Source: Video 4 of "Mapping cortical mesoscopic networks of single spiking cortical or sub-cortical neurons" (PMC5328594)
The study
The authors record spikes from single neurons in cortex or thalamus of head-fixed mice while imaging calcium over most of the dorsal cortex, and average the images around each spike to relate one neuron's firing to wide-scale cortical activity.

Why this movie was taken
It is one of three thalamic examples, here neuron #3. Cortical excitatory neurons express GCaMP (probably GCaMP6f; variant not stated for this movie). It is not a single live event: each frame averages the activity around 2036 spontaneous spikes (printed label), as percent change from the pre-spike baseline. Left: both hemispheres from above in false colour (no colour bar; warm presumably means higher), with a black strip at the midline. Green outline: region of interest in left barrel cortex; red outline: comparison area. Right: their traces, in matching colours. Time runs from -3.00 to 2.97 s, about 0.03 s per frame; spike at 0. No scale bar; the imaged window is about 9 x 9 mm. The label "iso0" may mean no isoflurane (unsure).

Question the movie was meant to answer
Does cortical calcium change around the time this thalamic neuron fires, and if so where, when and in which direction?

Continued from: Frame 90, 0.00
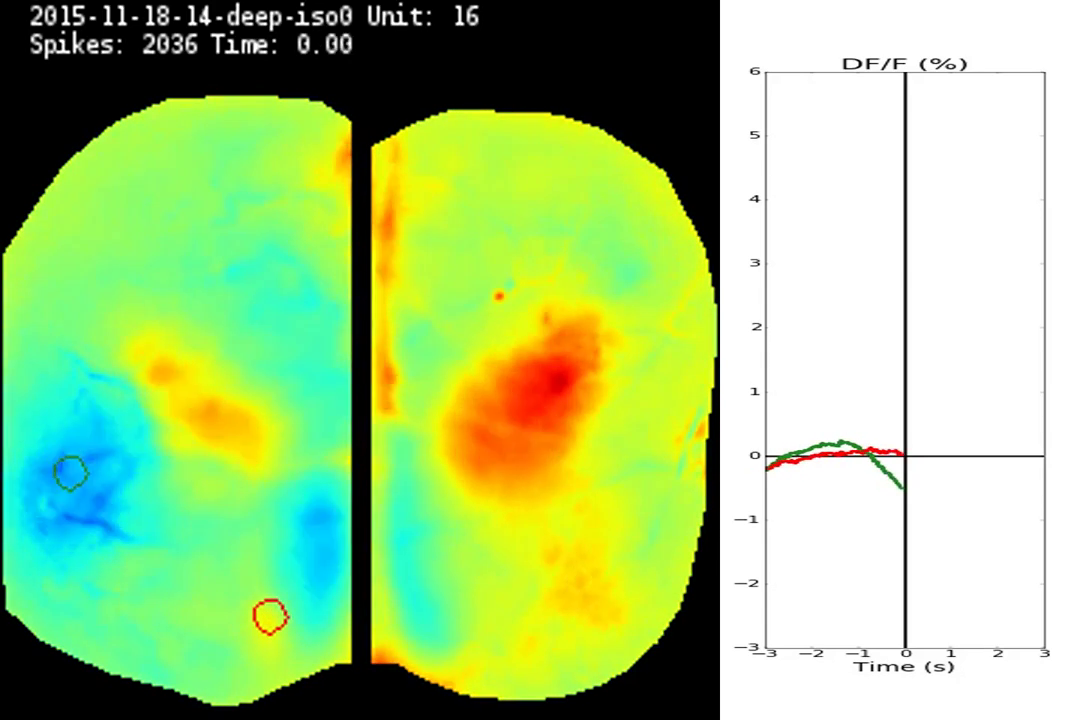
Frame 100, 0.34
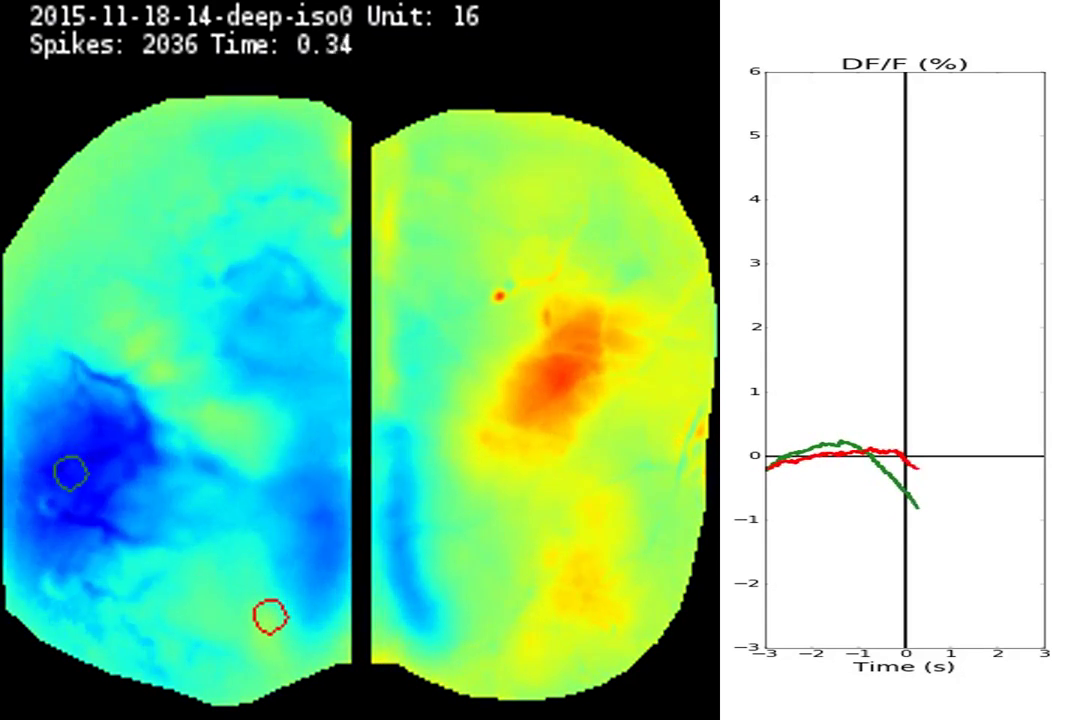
The spike brings no visible excitation to cortex; instead the shared fall runs on past it for about 0.2 to 0.3 s, mainly on the left. Barrel calcium falls from about -0.53% to -0.84%, somewhat steeper than before, so the spike continues a trend rather than starting one. Left limb cortex loses as much, crossing zero to about -0.27%, and its active patch nearly disappears. Left medial frontal cortex drops clearly by 0.17 s, and a low bridge across parietal cortex joins barrel to retrosplenial cortex, which stops deepening by about 0.25 s. Retrosplenial and barrel areas rose together before -1.3 s, which suggests connected populations losing shared drive.

The right limb patch shrinks around its anterolateral core, and the posterior medial area reaches about -0.23%. Right retrosplenial cortex shares the fall, but right barrel cortex dips only slightly, which strengthens the case for a lateralised link.

Feedforward inhibition from thalamic input could add to the loss, but cannot explain its start before the spike. Delayed blood-volume increase after the earlier barrel activity could also darken the signal, since branching vessel-like streaks deepen there; in mice expressing plain GFP, haemodynamics alone produce changes of similar size (PMC12119086).

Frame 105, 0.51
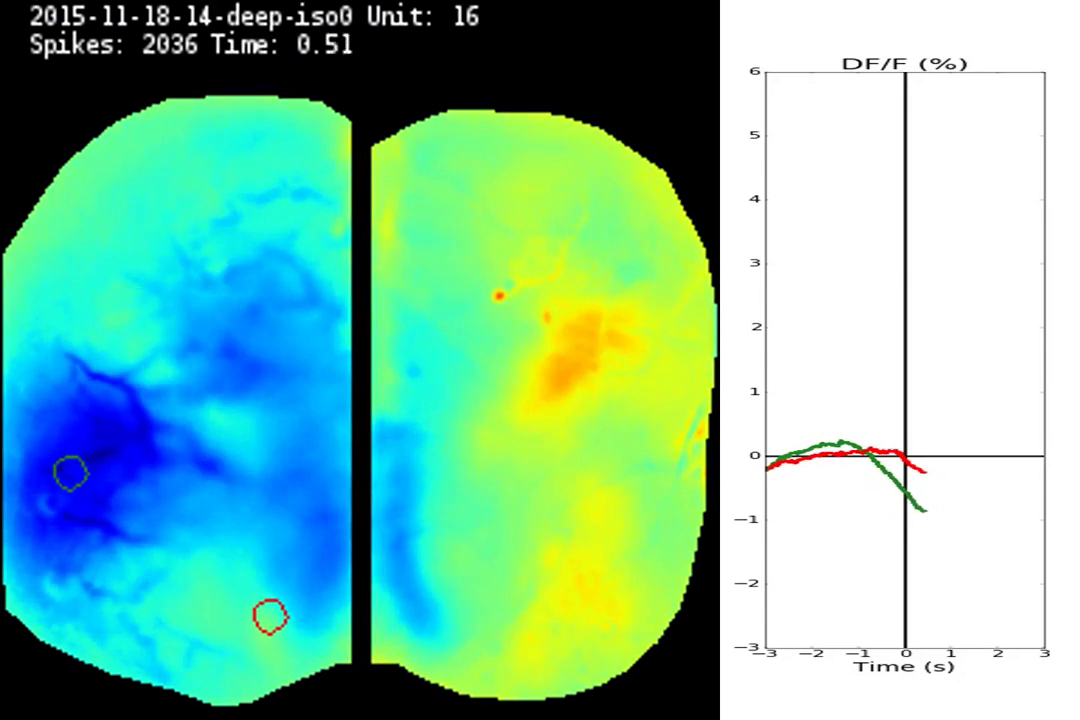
Loss of activity now slows in left barrel cortex but continues in its medial neighbour, as if the local withdrawal of excitation is nearing its limit. Barrel calcium slips only from about -0.84% to -0.87%, about a fifth of its earlier rate. Left limb cortex instead falls from about -0.27% to -0.45%, leaving only a fading remnant, and a low focus deepens at its anteromedial edge. The parietal bridge to retrosplenial cortex also deepens, and a second low strip runs from barrel toward frontal cortex.

Barrel cortex is known to project to whisker motor cortex (PMC5938399), but this focus lies about 1.5 mm behind the frontal site that is active with barrel cortex in Video 1, filmed over the same field. It is therefore more likely limb sensorimotor cortex, losing drive later than the barrel cells. The right limb core also weakens, so a bilateral ebb persists beneath the left-sided network. Retrosplenial cortex changes little, and the posterior medial area levels off near -0.25%. GCaMP lag means barrel firing may already have stopped falling, but sharpening vessel-like streaks keep a blood-volume contribution possible.

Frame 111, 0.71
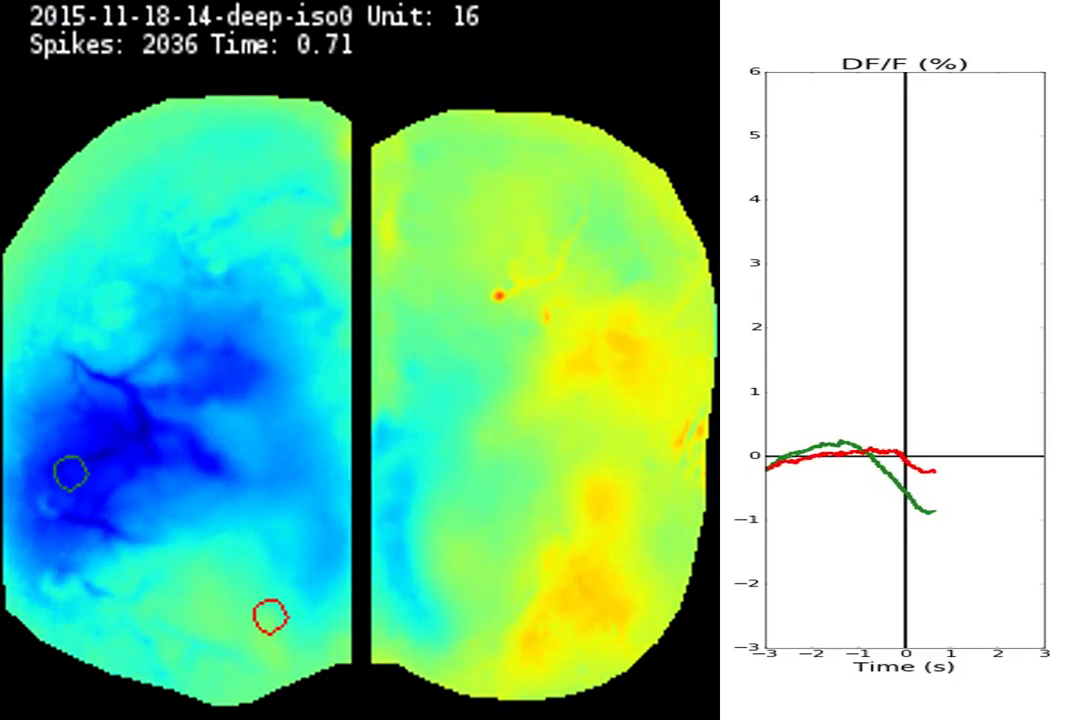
Left barrel cortex passes the bottom of its decline, while midline areas begin to recover. Barrel calcium is lowest, near -0.9%, at about 0.5-0.6 s and then turns up to about -0.8%, and the posterior medial area edges up from its own low of about -0.25%. Retrosplenial cortex brightens steadily in both hemispheres, as does anterior medial frontal cortex on the left. Renewed shared drive could lift these areas together.

Left limb cortex instead keeps falling, to almost -0.6%, and the low focus at its anteromedial edge merges more closely with barrel cortex as the limb remnant fades into it. Parting company with medial frontal cortex supports placing this focus in limb sensorimotor cortex. The right limb core also fades and spreads, while right posterior lateral cortex, probably visual or association areas, strengthens slightly.

The trough thus narrows to left sensorimotor cortex. Slow GCaMP decay means firing may have recovered earlier, but persistent branching streaks across the trough suggest blood volume contributes to its depth.

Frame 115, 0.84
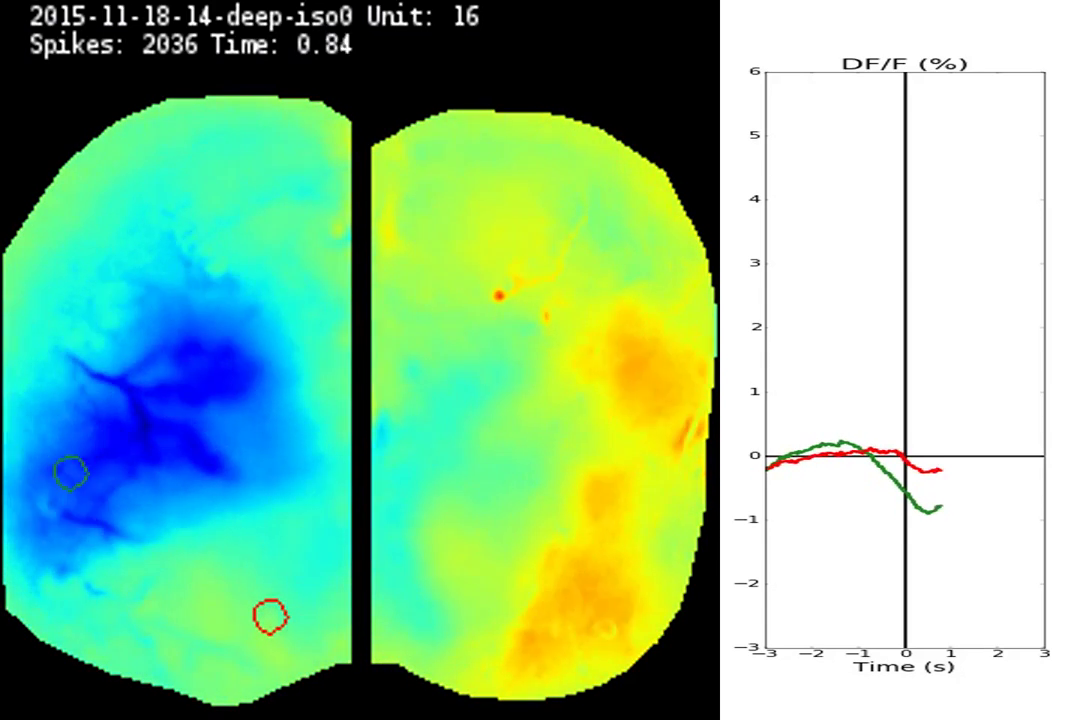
The low point moves medially: barrel cortex recovers while limb sensorimotor cortex is still falling. Barrel calcium climbs from about -0.8% to -0.7%, and the low zone clears first around the outlined region. Left limb cortex slips from about -0.57% to -0.65%, its lowest so far. Barrel cortex also peaked and fell before limb cortex earlier, so one slow sequence may be passing through connected areas, by horizontal connections or staggered thalamic drive.

Retrosplenial cortex continues to recover, on the left until its low strip has almost gone, while the posterior medial area stays near -0.22%. Right limb cortex dips weakly opposite the left focus, while activity there withdraws laterally and then strengthens in lateral somatosensory cortex. Right posterior lateral cortex strengthens too, so the hemispheres differ most laterally.

The branching streaks stay fixed as barrel cortex recovers around them, which supports a vascular contribution, though the moving focus probably reflects neural activity.

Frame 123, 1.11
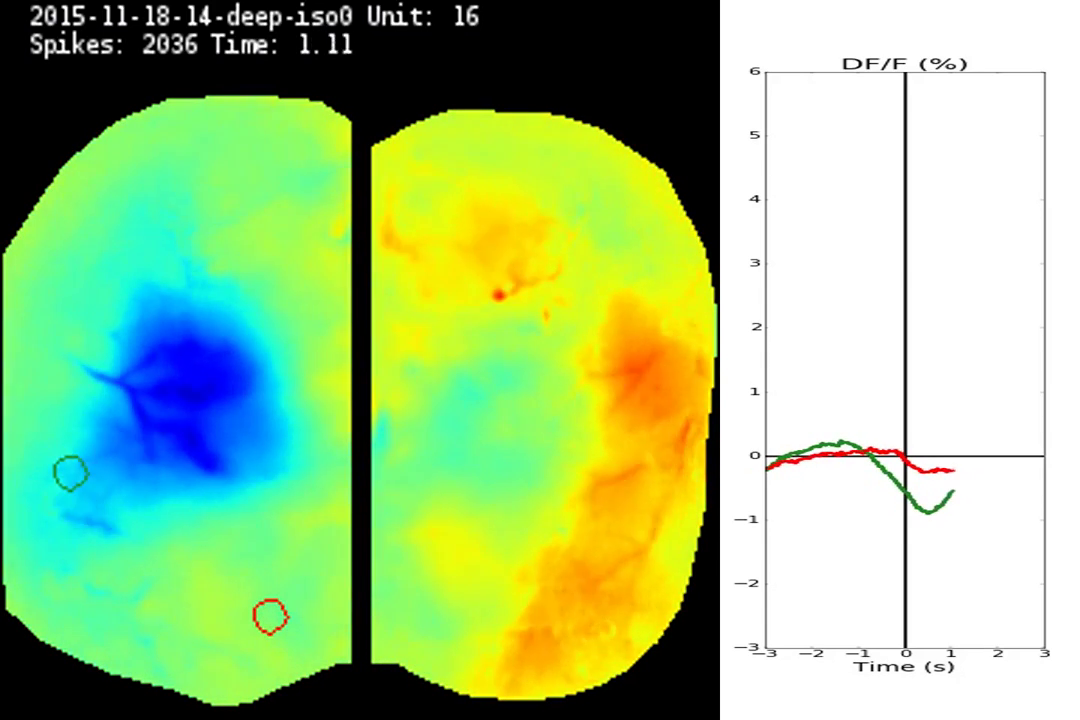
Left barrel cortex rejoins the recovering sheet, leaving limb sensorimotor cortex as the main area still depressed. Barrel calcium climbs steadily from about -0.7% to -0.45%, about as fast as it fell just after the spike, so excitatory firing has probably resumed there. The trough clears from its lateral, posterior and midline edges, while its core stays put and deepens slightly, to about -0.7%, with a lower anterolateral part. The low point thus arrives later with distance from barrel cortex, as either a slow spread or two areas with different timing could produce.

Medial frontal and retrosplenial areas also rise on both sides, and right frontal cortex, probably motor, becomes active from about 0.98 s. Right lateral somatosensory and posterior lateral foci join into a continuous band, while right limb cortex stays weakly low opposite the left trough. Returning arousal or thalamic drive could lift these areas, with limb circuits lagging. The posterior medial area stays near -0.22%, so recovery is uneven. Persistent branching streaks across the left core suggest that blood volume helps prolong its deficit.

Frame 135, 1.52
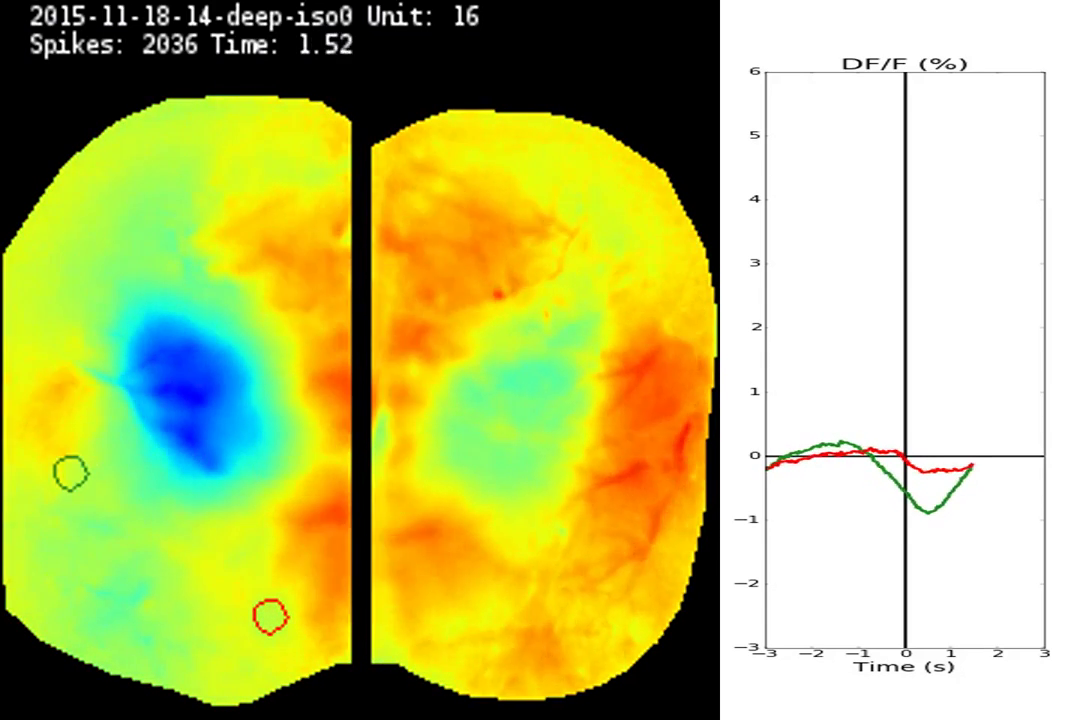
The barrel-midline network re-engages in both hemispheres, leaving the limb areas as a bilateral pair of depressed populations. Barrel calcium climbs steadily from about -0.45% to -0.07%, overtaking the posterior medial area at about 1.45 s; that area lifts only late, to about -0.13%. Medial frontal and retrosplenial cortex become active from small midline patches at about 1.3 s, then strengthen. Left lateral cortex just anterior to the outlined region joins at the end; this is still barrel cortex, because the barrel focus in Video 1, filmed over the same field, lies at this spot. It faces the already active right lateral somatosensory cortex.

The left limb trough shrinks inward and its core weakens only slightly. Right limb cortex stays weakly low as its surroundings rise, and its anterolateral part deepens, so a simple global return of arousal no longer suffices. Near -0.5 s limb areas were high while barrel and retrosplenial cortex fell; this near-reversal suggests two networks alternating slowly, perhaps through different thalamic inputs. Callosal axons could help match the sides, but the deeper left trough still suggests a lateralised component. The streaks posterior to barrel cortex fade, while those at the trough's lateral edge persist, so blood volume may still contribute there.

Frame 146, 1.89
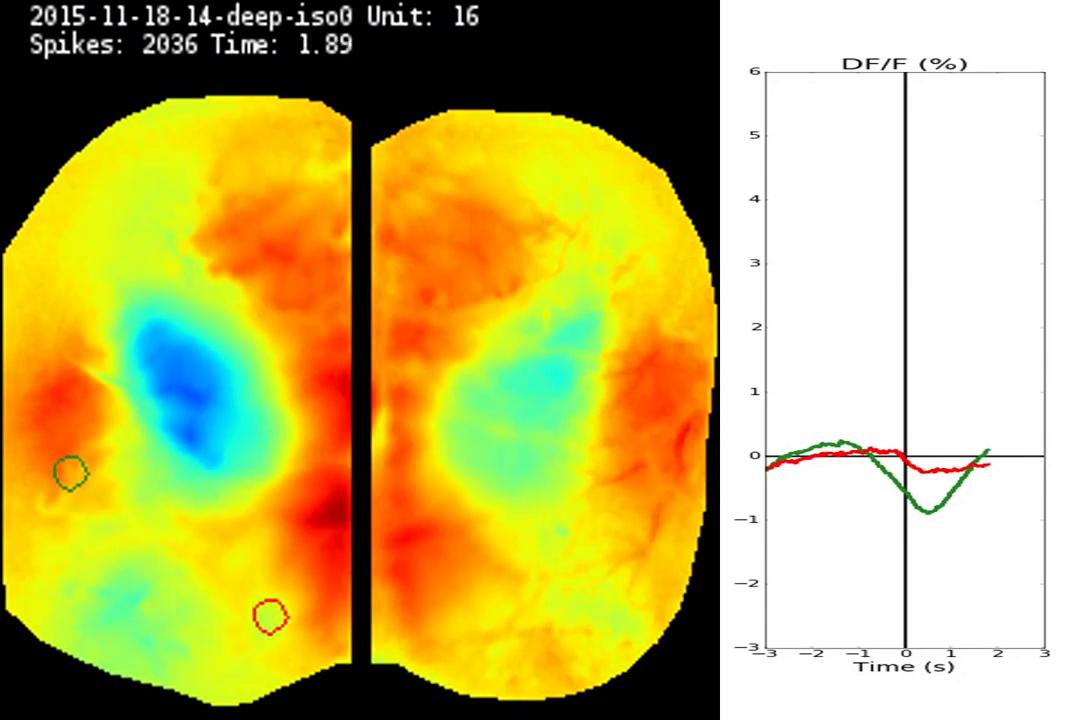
The barrel-midline network moves from recovery into a new active phase, and the two hemispheres become more alike. Barrel calcium rises steadily from about -0.07% to 0.1%, crossing zero at about 1.65 s, while the posterior medial area stays near -0.12%. The left barrel focus strengthens and spreads back over the outlined region, while retrosplenial and medial frontal cortex rise too, most strongly on the left. The frontal focus now lies close to the whisker-linked frontal site seen in Video 1, so whisker sensory and motor areas are probably active together, through recurrent excitation or restored thalamic drive.

The left limb trough shallows and shrinks, whereas right limb cortex dips further, mainly anterolaterally. Right lateral activity eases slightly, and the posterior lateral band fades on the right. The left excess therefore narrows, although its trough is still deeper, with a vessel-like streak at its lateral edge.

Barrel cortex is approaching its level before -1.3 s, about three seconds earlier. The thalamic spikes may thus tend to fall within one phase of a slow cortical cycle, but one cycle cannot establish a rhythm.

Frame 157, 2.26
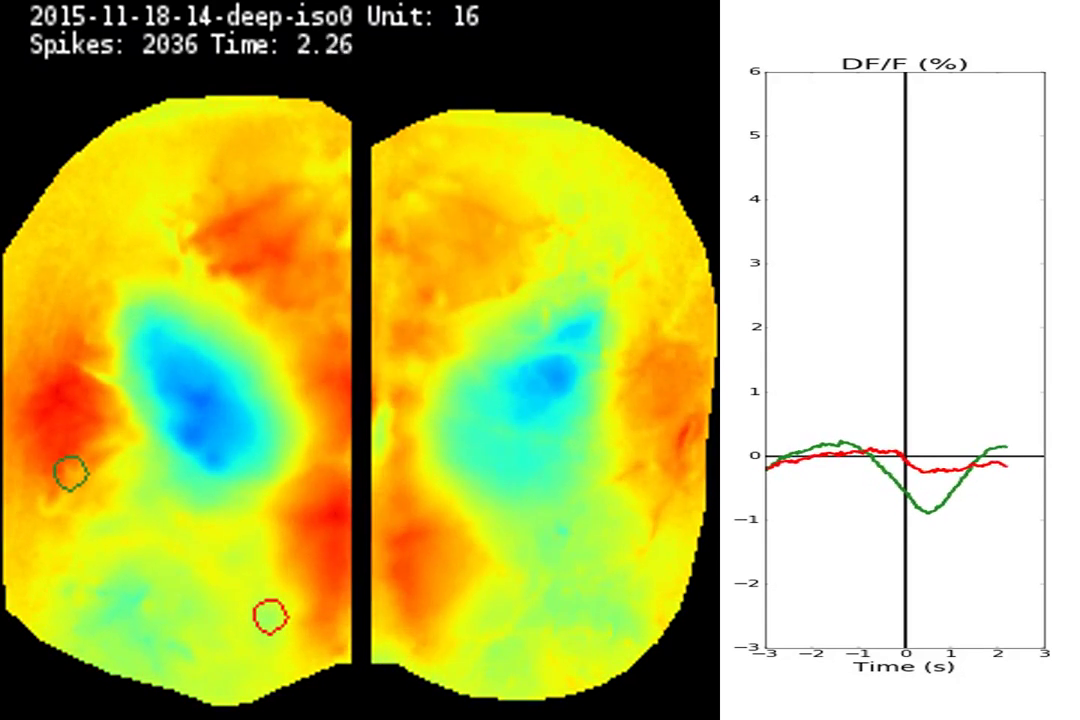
The barrel-midline network begins to come apart: left barrel cortex settles on a plateau while its midline partners lose activity. Barrel calcium gains only slightly, from about 0.1% to 0.15%, although the focus just anterior to the outlined region still strengthens. Retrosplenial cortex holds until about 2.05 s, then fades on both sides, and medial frontal cortex weakens more on the right. These areas therefore do not rise and fall as one unit, perhaps because local recurrent excitation or whisker input sustains barrel cortex as shared drive wanes.

Right limb cortex deepens steadily, most in its anterolateral part, probably forelimb representation, while the left trough changes little. The limb deficits become more alike, but right lateral and posterior cortex also fade, so a left bias returns in barrel cortex.

Right limb and midline areas now fall together, which weakens my two-network alternation and any simple repeat of the pre-spike cycle. At more than 2 s after the spike, this may be ongoing cortical fluctuation rather than a response to it.

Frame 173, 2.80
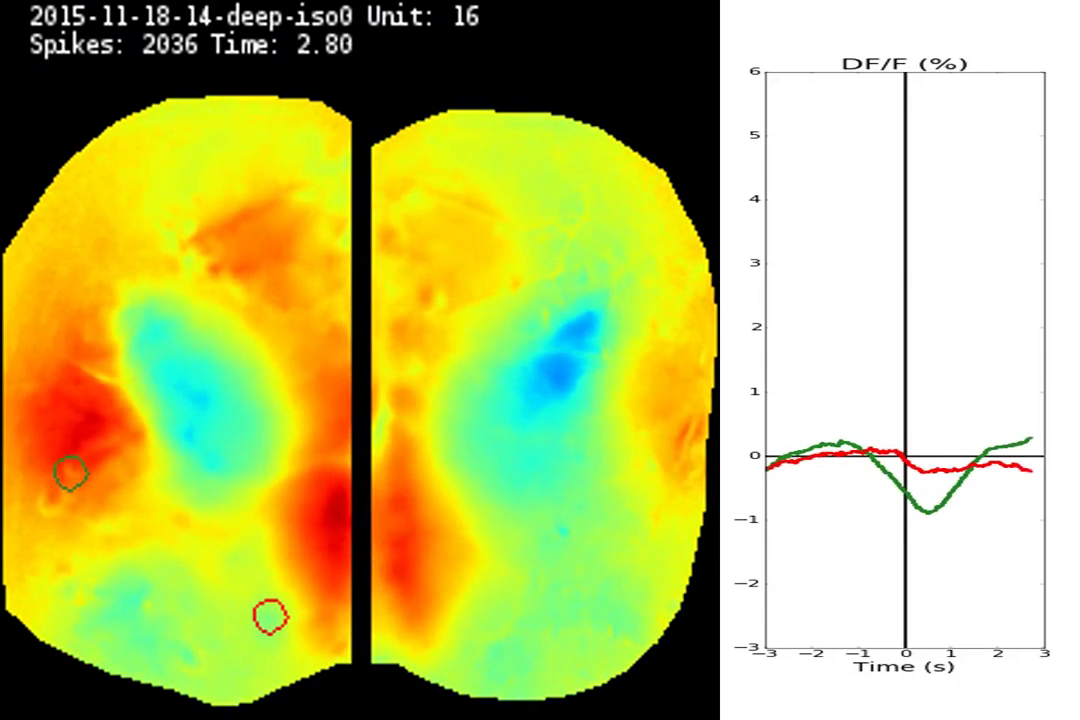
Left barrel and retrosplenial cortex renew their activity while frontal cortex and much of the right hemisphere lose theirs. Barrel calcium rises from about 0.15% to 0.28%, above its pre-spike plateau, as the left lateral focus extends back over the outlined region, most clearly after 2.7 s. Retrosplenial cortex strengthens on both sides, with brief reversals, so the fading I noted was only a pause.

Medial frontal cortex keeps weakening, more on the right. Rising barrel activity is therefore not enough to sustain it, and barrel and retrosplenial areas probably share a separate input, perhaps thalamic.

The left limb trough shallows, mostly by about 2.5 s, but right limb cortex stays low in its anterolateral core and is now the deeper side. Callosal coupling thus does not hold the pair level. The posterior medial area slips to about -0.23%, so this is no global arousal rise. Such a large late signal suggests that the spike average captures slow, ongoing network fluctuations, not just a response to the spike.

